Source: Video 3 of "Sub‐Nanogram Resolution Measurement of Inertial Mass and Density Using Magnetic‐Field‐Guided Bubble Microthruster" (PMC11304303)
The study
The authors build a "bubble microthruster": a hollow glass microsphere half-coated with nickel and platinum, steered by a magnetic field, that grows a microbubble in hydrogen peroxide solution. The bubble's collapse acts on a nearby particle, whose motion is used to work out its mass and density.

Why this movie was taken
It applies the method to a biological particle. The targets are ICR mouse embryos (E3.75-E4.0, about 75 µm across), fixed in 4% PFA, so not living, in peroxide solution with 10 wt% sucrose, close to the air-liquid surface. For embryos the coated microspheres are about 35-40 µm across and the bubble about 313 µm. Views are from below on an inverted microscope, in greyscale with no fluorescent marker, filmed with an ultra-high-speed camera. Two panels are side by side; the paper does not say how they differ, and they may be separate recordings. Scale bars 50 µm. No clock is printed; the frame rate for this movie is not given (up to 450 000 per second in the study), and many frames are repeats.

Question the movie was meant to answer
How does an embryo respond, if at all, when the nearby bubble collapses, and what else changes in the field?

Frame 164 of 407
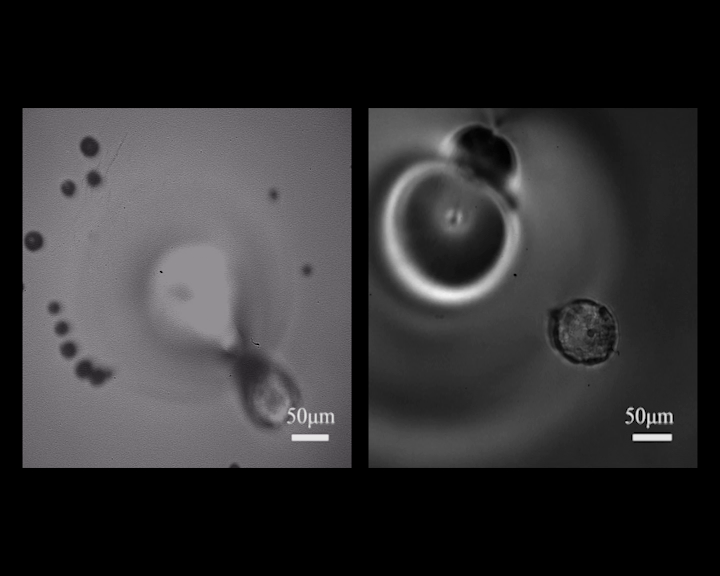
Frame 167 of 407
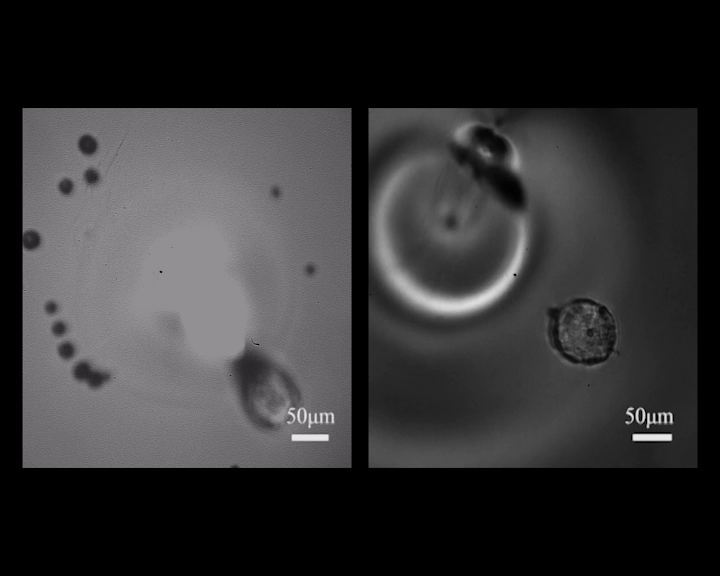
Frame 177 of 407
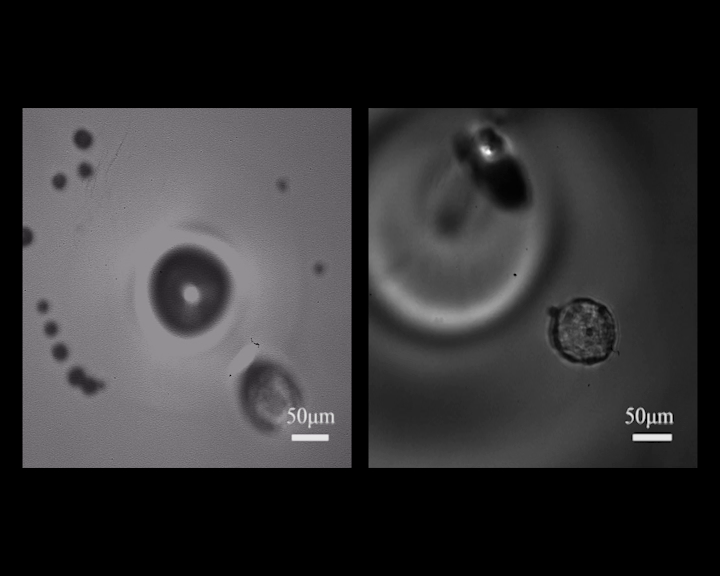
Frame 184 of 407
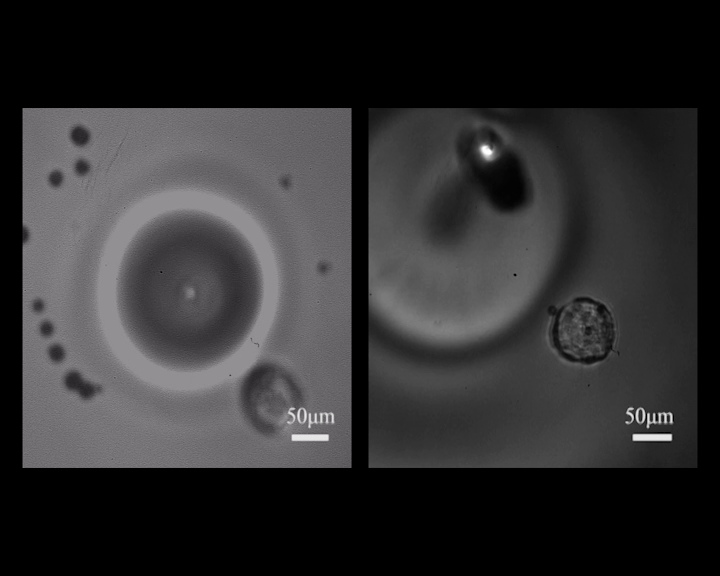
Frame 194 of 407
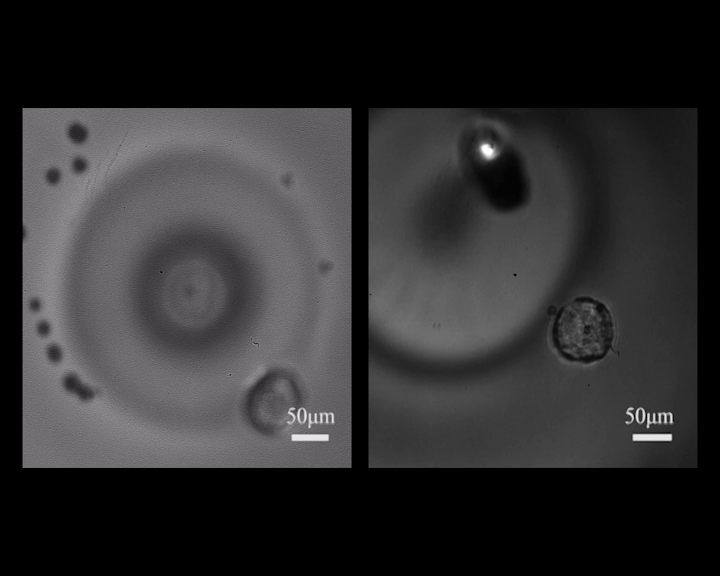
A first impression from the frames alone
Twin specks seem to move out and back in opposite phase to the embryo. Seen: across the close-ups the faint twin specks shift gradually away from the old bubble site until about frames 233-256, then creep back through 407. Each leg looks like several micrometres to roughly 10 µm by eye, while the black dot stays put. The embryo does the reverse: it approaches the site until about 233, turns by 270, then recedes. Note 14 treated nearby specks as fixed. Inference: the specks may be free tracers in a recirculating or sloshing flow whose surface and deeper layers, or two sides of one eddy, run in opposite directions. Both reversing at about the same time would favour carriage by flow over the embryo's own momentum, which matters for reading mass from displacement. The specks are near the limit of visibility, and changing surface refraction could shift them apparently.

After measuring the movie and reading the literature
Bystander specks drift back as pushed embryo advances
In one recording, two tiny free specks moved about 10 µm out after a bubble collapsed and then drifted about 9 µm back while a nearby fixed mouse embryo did the opposite; some, not all, bystanders in two other recordings also drifted back, which fits flow already described around such bubbles.

First, what could not be tested or came out against. No depth, clock, neutral beads or floor pattern is available, so carriage by flow is an inference. The full mirror movement appears in 1 of 3 collapse events. In the left panel and in Video 1, bystander and target first move out together. Only 4 of 8 tracked bystanders drift back.

The embryos are fixed, so nothing biological moves by itself. Small free objects can show whether liquid is moving around the target.

The first reader's observation holds in the right panel. The paired specks go from 87.5 to 96.0 px from the bubble site over frames 152-226, then return to 88.9 px by 407: about 10 µm out, 9 µm back, with 0.2 px scatter. The embryo closes until 234-242, then leaves. The black dot stays within 0.1 px. The match is looser than it looks: the specks do most of their outward movement before 194, the embryo most of its approach after it, and picture-to-picture changes correlate only at -0.43 in the late phase. The specks are about 55° from the embryo, not opposite it.

The outward leg runs under sweeping surface rings and a changing light gradient, so refraction may account for part or even most of it; the authors warn of such tracking errors. The return is cleaner: light at the specks is flat from 308 to 407 while they still move. In those frames another free object goes outward, which a simple relaxing surface would not readily give.

The late return recurs in part. In the left panel two of five bystanders, both on the right, turn at 212-224 and come back 2-5 px as that embryo departs by 35 px; the three on the left keep going. In Video 1 the one bystander comes back about 4 px after the waves pass, against dust points steady to about 0.8 px, while the target leaves.

The best account, not proved, is ordinary collapse hydrodynamics: inflow, rebound, then a jet at the target with liquid drawn in from other directions. The source's simulation contains such inflow, though its text follows the target. PMC6189969 saw it with tracer beads: all inward first, then those in front outward and those behind inward. What is left as new is the embryo setting.

The reader's interpretation is partly supported. Flow is likely for the return. Opposed layers are untested. Near-simultaneous turning does not rule out the embryo's own momentum, and no effect on the mass measurement was tested.

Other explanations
1. Apparent shift by tilted light through the curved surface. FOR: specks change contrast; rings cross them; the y gradient goes -0.42 to +0.39 over 184-209, during the outward leg. Most of that leg (6.1 of about 8.5 px) falls before 194, in the disturbed light. AGAINST: the return continues under steady light with other objects going out. The control (left scratches, dust within 0.25 px) is weak because those marks may lie on camera or optics. A slow tilt without brightness change is not excluded. About 30% as main cause of the outward leg, 12% for the return.
2. Whole-field drift. AGAINST: free objects go different ways in the same frames. Under 5% as sole cause; in the left panel most bystanders share a leftward drift, so drift may add to their 'return' (about 20% there).
3. Opposed surface and deep layers. No depth is known; untested. About 15% as contributor.
4. Microsphere recoil or turning drives late flow. FOR: it turns and in Video 1 goes back in, 87.2 to 80.0 px. Not separable; about 20% as contributor.
5. Tracking noise: under 2% for the right-panel specks; about 5% for Video 1, where wave frames disturb the dust matches too.

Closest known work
Nearest: PMC6189969 (opened). Polystyrene tracers around a Pt-SiO2 bubble micromotor: after collapse all move towards the centre; next the motor and tracers in front move away while those behind move in, with a jet and vortex pair. Same: the split into inward and outward motion. Differs: bare motor, no embryo or target. Left as new: only that it is seen with an embryo target, with a slow return during the target's advance.
PMC11304303 (source, opened): target motion and simulated flow; no bystander analysis found.
PMC13089179 (passages opened): particles go out on bubble expansion, in on collapse; cavitation bubbles, no micromotor.
PMC10384430 (passages opened): simulated inflow and micromotor displacement; no tracers found in those passages.

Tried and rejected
Could not be run: depth of the specks, neutral-bead flow map, real time scale of the right panel, a focused floor pattern as refraction control, recordings without an embryo.
Came out against: full mirror in the left panel and Video 1; picture-to-picture correlation only -0.43 late; third right-panel object goes out.
Discarded measurements: single-reference matching of specks in early frames; dust centroid 'd2' drifting up to 4 px through a low threshold; unstable left pair 'botB', not among the eight; left embryo corner match jumping at 396-407 beside lettering, replaced by a masked ring fit; Video 1 dust centroid (2 px noise), replaced by matching, in which dust point d1 still failed in several frames. A single clockwise eddy does not fit the third object.

